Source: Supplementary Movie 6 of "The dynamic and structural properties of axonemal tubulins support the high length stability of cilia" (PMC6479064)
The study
The authors extract tubulin with salt from axonemes of the green alga Chlamydomonas reinhardtii, purify it, and characterise how microtubules made from it behave in vitro, with bovine brain tubulin for comparison.

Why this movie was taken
It is one of the dynamic assays on single axonemal microtubules. There are no cells. Short GMPCPP-stabilised, TAMRA-labelled bovine brain seeds are fixed to a coverslip by anti-TAMRA antibodies, and unlabelled axonemal tubulin with GTP is added at 28 °C. Imaging is label-free interference reflection microscopy: microtubules appear dark on a grey, grainy background, and the depth of contrast reflects how much microtubule material (how many protofilaments) is present. Single panel. The printed clock runs from 00:00 to 15:00 (min:s), about 5 s per frame. There is a black scale bar, length not stated. The tubulin concentration, and which axonemal fraction was used, are not given for this movie.

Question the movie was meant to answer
How do the length and contrast of an axonemal microtubule, especially at its ends, change over time?

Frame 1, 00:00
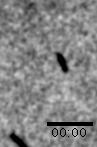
The system is a single microtubule end, rebuilt outside the cell. A short GMPCPP-stabilised brain-tubulin seed, held to the glass by antibodies, serves as a template. Axonemal αβ-tubulin dimers carrying GTP can add to both of its ends, usually faster at the plus end. In microtubules generally, GTP is hydrolysed after a dimer joins the lattice. A GTP-rich cap holds the protofilaments together, and losing it lets them peel apart and the polymer shrink (catastrophe), sometimes followed by rescue. The seed hydrolyses its nucleotide very slowly, so it should survive such cycles. In Chlamydomonas this tubulin builds the long-lived axoneme, where doublet partners and accessory proteins stabilise it. Here the assay asks what tubulin does without them. Because interference contrast scales with the material present, it can report both length and whether an end carries its full set of protofilaments.

At 00:00 the central filament is a short, uniformly dark rod with blunt ends, probably a bare seed, although without the TAMRA channel a very short axonemal extension cannot be excluded. A second filament, probably another seed, is cut off by the field edge. No extension is resolvable beyond the central rod, and the magnified area beside it holds only background speckle. The rod's polarity cannot yet be told.

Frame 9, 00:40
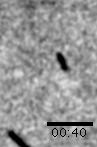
The central seed has not yet produced a lasting axonemal extension. Its dark body keeps the same length and full contrast over 40 s, as expected if the GMPCPP lattice stays intact. Its lower end is less sharply bounded, with a faint grey fringe at 00:25 and again at 00:40. This could be a few protofilaments starting to build from the seed, or a short-lived addition that was lost again, but the fringe is barely above the background speckle and does not lengthen steadily.

The neighbouring filament is probably already growing. Its visible end moves outward by roughly a sixth of the central rod's length, while the central rod shifts far less, so drift alone does not explain it. GTP-tubulin is therefore probably adding there from the start, perhaps onto an extension that existed before recording.

Two ends in the same tubulin solution thus start at different times. A lag before elongation would fit other work, where starting a stable end on a blunt seed is slower than extending one already established. Neither end can be called plus or minus yet.

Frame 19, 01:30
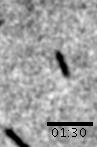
The central seed has now nucleated an axonemal extension, almost entirely from its lower end. The dark filament is about a third longer than at 00:40, while its upper end has barely moved. GTP-tubulin is therefore adding much faster at the lower end, probably the plus end, though polarity remains an inference.

Growth is uneven. The end creeps forward until 00:55, then at 01:05 a pale, tapered tip projects past the dark body. By 01:15 most of that stretch is dark, and the end then advances little, looking tapered again at 01:20 and blunter at 01:30. Some protofilaments probably lead and the others fill in behind, although a tip lifting off the glass would also look pale. The faint fringe at 00:40 now looks more like the start of this extension.

The neighbour's visible end has moved outward more than the central filament's upper end has, so slow growth there is more likely than drift alone.

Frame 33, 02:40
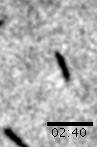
The axonemal extension keeps growing from the same lower end, but more slowly than during its first burst. The whole filament gains only about a seventh of its length in 70 s, and no shrinkage clearly exceeds frame-to-frame flicker. GTP-tubulin addition therefore still outpaces loss, and the stabilising cap has probably held.

The end advances in two rounds. A pale taper projects at 01:40, and the dark body catches up with much of it between 02:05 and 02:15. A new taper extends at 02:15 to 02:30, then is mostly dark by 02:40. This repeat strengthens the idea that a few protofilaments lead and the others fill in behind, closing the lattice, although a lifted tip settling onto the glass could look similar.

The upper end gains no resolvable length, consistent with a slow minus end. The neighbour's end shifts only about as much as the central filament's upper end, so its growth cannot be separated from drift here.

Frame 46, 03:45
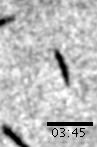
The central microtubule keeps extending from its lower end, but the new stretch is incomplete. That end stays nearly still until 03:25, and its last part pales briefly around 03:10 to 03:20 before recovering. A longer pale tip projects by 03:35 and by 03:45 has darkened only partly, still narrowing to a point. The filament is about a fifth longer than at 02:40, yet its full-contrast body has hardly advanced. Some protofilaments are probably now running well ahead of the others, though the tip may also be partly off the glass.

The lower neighbour steps outward at about 03:00 and then holds, with a paler tip. This is more than the central filament's upper end shifts, so slow growth there is likely as well.

A third filament at the left edge behaves differently. It shows a faint extension at 03:10, almost vanishes at 03:25, then reaches well into the field by 03:45, with a paler outer part. This could be shrinkage followed by regrowth. However, its return is several times faster than the central end's growth, so a longer free end swinging or settling onto the glass probably contributes. I would not call a catastrophe or rescue yet.

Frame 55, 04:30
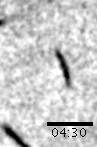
The central microtubule has nearly stopped lengthening, but it is not shrinking. Its lower end lies only slightly farther out than at 03:45, close to the frame-to-frame flicker, and the upper end adds nothing resolvable. Tubulin addition and loss at the lower end are therefore close to balanced for now.

The tip's structure is less settled. From 04:10 the last stretch is mostly paler than the body, and at 04:30 it is still grey, so the filling-in seen in earlier rounds has not clearly followed. The end probably has an incomplete set of protofilaments, though it could also be slightly off the glass. I cannot tell whether this pale stretch will close or be lost.

The left-edge filament's outer part pales by 04:00, darkens again by 04:10, then fades to a faint streak beyond a dark stub by 04:30. Fading along a persisting path favours a flexible end moving toward and away from the glass, and weakens the case for shrinkage and regrowth at 03:25 to 03:45.

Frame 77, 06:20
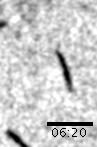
The neighbouring filament's visible end has shrunk abruptly. It creeps outward until 05:25, when its tip looks pale, and one frame later, at 05:30, that stretch is gone and a blunt dark end remains, holding the same place to 06:20. Losing in 5 s what took minutes to build fits a catastrophe: the GTP cap probably failed and the protofilaments peeled back. The new end lies close to its position early in the recording, so the collapse probably stopped at or near the GMPCPP seed. The central filament barely moves, so drift cannot explain it, and lifting off the glass is less likely because the end stays short.

The central microtubule did not follow. Its lower end creeps out in small steps, around 04:45 and again near 06:00, but the outer quarter or so of the filament stays at roughly half the contrast of the body. The full-contrast body gains almost nothing, so the filling-in of earlier rounds has stalled and an incomplete wall probably persists for minutes, although a tilted end could also look pale. Each end keeps or loses its cap independently.

At the left edge, a bright patch lies just beyond the stub for most of this interval, possibly a segment raised enough to reverse its interference contrast.

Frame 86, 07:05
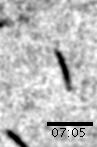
The central microtubule is in a prolonged pause, neither growing nor undergoing catastrophe. Its length is unchanged over 45 s within flicker, and both ends shift slightly together, which is drift. The lower tip stays greyer than the body through 07:00 and is only a little darker at 07:05. Tubulin exchange there is probably near balance, with lagging protofilaments perhaps catching up, though a tip settling onto the glass could look the same. A faint grey spur beyond the upper end recurs without lengthening, so I would not call it minus-end growth.

The neighbour has not regrown since its collapse. Its blunt end stays put, consistent with a bare seed that must nucleate again, as the central seed's early lag suggested.

The left-edge filament's outer part reappears by 06:40, then shows as a patch separated from its stub by a paler gap. That changing, broken contrast fits a flexible filament bending toward and away from the glass better than growth or loss at its end.

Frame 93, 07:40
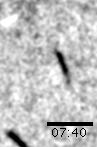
The central microtubule undergoes a partial catastrophe at its lower, presumed plus, end. The end is steady until 07:10. At 07:15 the long half-contrast stretch has lost most of its outer part, leaving a dark body with a short fringe. By 07:20 to 07:25 the body itself has drawn back by about a third, close to where the original seed ended. A pale tail of about half contrast still projects along the old axonemal track, so the visible filament is only about a tenth shorter than before, and a still fainter trace continues to near the former tip.

Most protofilaments have therefore probably lost their cap and peeled back in two steps within about 10 s, while a few stay in place. The tail's contrast flickers without its end advancing consistently, so I would not call regrowth. A tip tilting off the glass could also pale it, but the step from half contrast to a fainter remnant is what loss of further protofilaments would give.

The lower neighbour, which collapsed to a blunt end with no tail, still has not regrown. At the left edge, a bright patch in line with the stub replaces it by 07:35, in the place where a similar patch lay earlier. A raised segment with reversed interference contrast is likelier than a passing particle.

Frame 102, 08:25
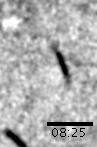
The lower end's collapse has halted, leaving a surviving remnant of the axonemal extension that neither vanishes nor regrows. The full-contrast body regains about a fifth of its length by 07:55, so some protofilaments at the base of the tail were probably refilled, but it gains nothing consistent afterwards. The half-contrast tail keeps its reach within flicker to 08:25, and the fainter trace beyond it also persists. Because the lost stretch has stayed lost while the tail stays put for 45 s, a few stable protofilaments left after the catastrophe are now the best reading. In five collapses of bovine microtubules in a companion movie of this study, blunt ends are left without such a tail.

The grey spur beyond the upper end slowly darkens, and is clearest at 08:25. It could be a few protofilaments starting at the presumed minus end, though it is still faint and fan-shaped rather than a clean extension.

The lower neighbour's end starts to move outward from about 08:00, more than the central filament drifts, so regrowth has probably begun there. The bright patch on the left persists in line with the filament, fitting a raised segment better than a particle.

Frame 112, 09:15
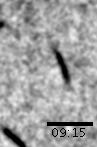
The lower end of the central microtubule is recovering, in what is probably a rescue: the partial catastrophe has given way to net addition of GTP-tubulin. Its full-contrast body is now about a fifth longer than at 08:25, mostly from the lower end. The inner part of the former pale tail fills from about 08:35, with flicker at 09:00, while its outer part is still near half contrast at 09:15. The outermost pale tip does not advance consistently, so new material probably completes lagging protofilaments along the surviving remnant rather than lengthening it. A tip settling onto the glass could look similar, but the body advances over tens of seconds.

The spur at the upper end keeps darkening overall, beyond the flicker at 09:05, so a few protofilaments are probably adding at the presumed minus end too.

The lower neighbour is regrowing. Its end advances steadily through this interval, by more than drift allows, and stays dark nearly to the tip. An end that collapsed without a visible tail has therefore restarted as well.

At the left edge, the bright patch shrinks and fades as a dark stub returns, so that filament was not lost. A raised segment settling fits this.

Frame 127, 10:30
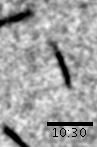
The central microtubule's lower end keeps filling in rather than elongating. By 10:30 its full-contrast body is about a sixth longer, and the outer part of the old pale tail has darkened strongly, while the faint outermost tip has not advanced. The recovering end has probably regained most of its missing protofilaments along the surviving track, with no new catastrophe.

The presumed minus end is now probably growing. Its grey spur lengthens and darkens between about 09:20 and 10:15, becoming a clear, narrow extension in line with the body while the body's own upper edge stays put. A few axonemal protofilaments probably extend there without closing into a full wall, although a tilted tip could also look pale.

The left-edge filament is a short stub through 10:15, with a brief bright patch beyond it near 09:50, then lies far across the field one frame later, at 10:20, and darkens further by 10:30. That is far faster than growth seen here, so a long, pre-existing microtubule most likely settled onto the glass. The lower neighbour gains a little more to about 09:40 and then holds, having regained roughly half of what it lost.

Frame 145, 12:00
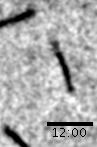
The central microtubule's lower, presumed plus, end resumes slow growth and then pauses again, so tubulin addition briefly outpaces loss before the two come near balance. The body advances to about 11:15, leaving it roughly an eighth longer than at 10:30, then holds to 12:00 without a new catastrophe. This end has now passed its reach before the collapse, and with more complete contrast. A dark knob recurs at its tip from 11:00, sometimes behind a paler or narrower neck. Protofilaments may be splaying or filling unevenly there, but a tip dipping toward the glass could look similar.

The spur at the presumed minus end persists, strengthening the case for real material, but it has nearly stopped lengthening. By 12:00 its outer part is darker than its base and has swung sideways relative to the body. A simple taper of missing protofilaments does not explain that; a thin, flexible extension bending near the glass probably does.

The left-edge filament stays dark, supporting settling, and its tip creeps steadily outward, suggesting slow growth. The lower neighbour keeps its regrown length and adds nothing resolvable.

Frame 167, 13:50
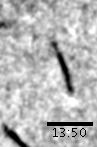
The left-edge filament loses nearly all its dark length within one frame, between 13:40 and 13:45, leaving a short stub. Until then it was fully dark and its tip crept slowly outward. Catastrophe is the obvious cause, but the loss is over three times faster than the collapses of the other two filaments, and a bright patch appears where its outer part lay. Reversed contrast there means material probably remains but is raised, so lifting off the glass is more likely, with some real loss possible.

The central microtubule's lower, presumed plus, end keeps its dark length within flicker. However, a bright patch develops directly beyond the tip from about 12:15 and stays. In another movie of this study, bright segments continue dark, curving tips in the same way, so the outermost protofilaments here may curve up off the glass, hiding some growth. Stuck debris is the alternative. At the opposite end the spur lines up with the body again by 12:55; its tip becomes separated from the body by a paler neck, without lengthening. A few protofilaments probably bridge the two.

The lower neighbour advances slightly again from about 12:55, becoming narrow and tapered, while the central filament barely shifts.

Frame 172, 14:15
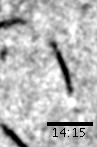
The left-edge filament comes back too quickly for tubulin addition alone. From a fading stub it advances most of the way in about 10 s, then mainly darkens and holds near the same reach to 14:15, with a bent tip and a bright patch beyond it, near its former end. A long, flexible microtubule partly settling back onto the glass, with its outer part still raised, explains this better than rescue and regrowth. The returned part is thinner and paler than before its disappearance, so some protofilaments may also have been lost.

A short dark rod appears below it at the field edge by 13:55 and stays, shifting and tilting slightly. Appearing within 5 s rules out gradual growth from a seed in view; a drifting microtubule fragment probably landed, or the end of a filament outside the field swung in.

The central microtubule shows no clear change in dark length at either end; its spur persists without lengthening, and the bright patch remains beyond its lower tip. The lower neighbour's narrow tip becomes darker and broader, with little advance beyond drift, so lagging protofilaments are probably filling in.

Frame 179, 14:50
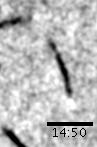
The short rod that appeared at the field edge leaves again: it holds until 14:20, slips toward the edge at 14:25, and by 14:30 only a trace remains slightly lower. It was probably a weakly held fragment, or the swinging end of a filament anchored outside the field; depolymerisation is possible but not needed.

The left-edge filament's outer part stays unsettled. Its full-contrast portion shortens at 14:20, recovers by 14:30 and is about a fifth shorter again by 14:50, yet a pale tail reaches beyond it and a bright patch stays farther out. A flexible tip sloping up from the glass fits this, though a thin, incomplete set of protofilaments may make the end easier to bend.

The central microtubule gains at most a little. Its lower tip shifts outward, but the narrow neck at the seed's other end shifts the same way by about as much, so this is drift rather than growth. The spur's far tip does not follow that shift, so slow lengthening at the presumed minus end is possible. The spur pales around 14:25 to 14:40, then darkens beyond its persistent neck, so its filling-in remains unproven. The lower neighbour shows no clear further growth.

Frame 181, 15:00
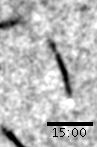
The central microtubule ends the recording without net change in its dark length, so tubulin addition and loss are probably near balance at both ends, as far as the material near the glass shows. Over these 10 s its length stays within flicker, and the narrow neck below the upper spur persists. The dark knob at the lower, presumed plus, end is still there at 14:55 but is replaced by a smoother, greyer taper at 15:00, with the bright patch still beyond it. A few protofilaments may have rearranged or been lost there, or the tip may have lifted slightly; one frame cannot separate these, and it is not a catastrophe.

The left-edge filament's outer part holds at 14:55, then pales at 15:00 along much the same path, again fitting a flexible end leaving the glass, though partial loss is possible. The lower neighbour's tip looks narrower and slightly farther out, but the filament also shifts sideways, so further growth is uncertain.

Across the movie, the central microtubule's lower end changed both length and completeness: it grew in steps, carried an incomplete outer stretch for minutes, partly collapsed at 07:15 to 07:20, and recovered along a remnant that was never fully lost.

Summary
A GMPCPP-stabilised brain-tubulin seed templates addition of axonemal GTP-tubulin without the axoneme's stabilising partners. The GTP cap normally holds protofilaments together; its loss lets them peel apart. After an initial lag, the central seed grew from its lower, presumed plus, end. At first pale, tapered tips later darkened, probably as lagging protofilaments filled in; from about 03:45 to 07:10 the outer stretch stayed near half contrast. At 07:15 to 07:25 that stretch and then the wall beneath it collapsed almost to the seed, leaving a pale tail along the old track. The tail persisted, filled from about 08:35, and by 10:30 the full-contrast body had passed its earlier length. Slow growth and pauses followed, and from about 12:15 a bright patch lay beyond the tip, perhaps protofilaments curving off the glass. A spur at the opposite end lengthened mainly between 09:20 and 10:15, later darkening beyond a narrow neck. The lower neighbour grew from the start, collapsed within 5 s by 05:30 to a blunt end, and regrew from about 08:00 to 09:40. The left-edge filament's dark and bright reappearances mostly suggest a flexible microtubule moving near the glass.

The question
Largely answered for length, partly for structure. The central microtubule's dark body roughly doubles between 00:00 and 15:00, mainly at the lower end, with slow steps and pauses interrupted by one collapse. Contrast changes independently of length. Before the collapse the outer stretch is at about half contrast; at 07:40 a grey tail, with a fainter trace to near the old tip, extends beyond a shortened body, so much of the wall was probably lost while some protofilaments stayed. By 11:15 that stretch is mostly dark again. At the other end, the spur never reaches the body's contrast along its whole length. Protofilament number is not calibrated, the body is clipped to black so changes within it are invisible, and height also changes contrast. Incomplete ends are therefore likely but unproven. Polarity is inferred.

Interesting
First, a partial collapse leaves stable protofilaments that seem to act as the track for recovery. The central tail began to fill after about 75 s, while its outermost faint tip stayed still. The neighbour, with no visible tail, began regrowing after about two and a half minutes, so a tail is not required, and two events cannot show that it speeds rescue. In five bovine collapses in a companion movie no tail remained. Confidence is moderate for the tail, low for its role. Many collapses of both tubulins could be compared, using calibrated contrast and a focus series to exclude tilt.

Second, the spur's narrow neck lies close to the original seed's upper end. Few protofilaments may bridge the seed to a more complete axonemal segment, perhaps because brain and axonemal lattices join poorly. Confidence is low; bending near the glass is an alternative. Imaging the TAMRA seed, cryo-electron tomography of the junction and axonemal-tubulin seeds would test this.

Third, protofilament extension and wall closure look like separable steps: early tapers filled within tens of seconds, a later one stayed open for over three minutes and then failed. An open wall may favour catastrophe, since the neighbour's tip was also pale just before it collapsed. Confidence is moderate for the pattern, low for the cause; bovine ends in the companion movie can also carry a pale stretch. Faster calibrated imaging across tubulin concentrations could show whether closure limits growth and protects the end.

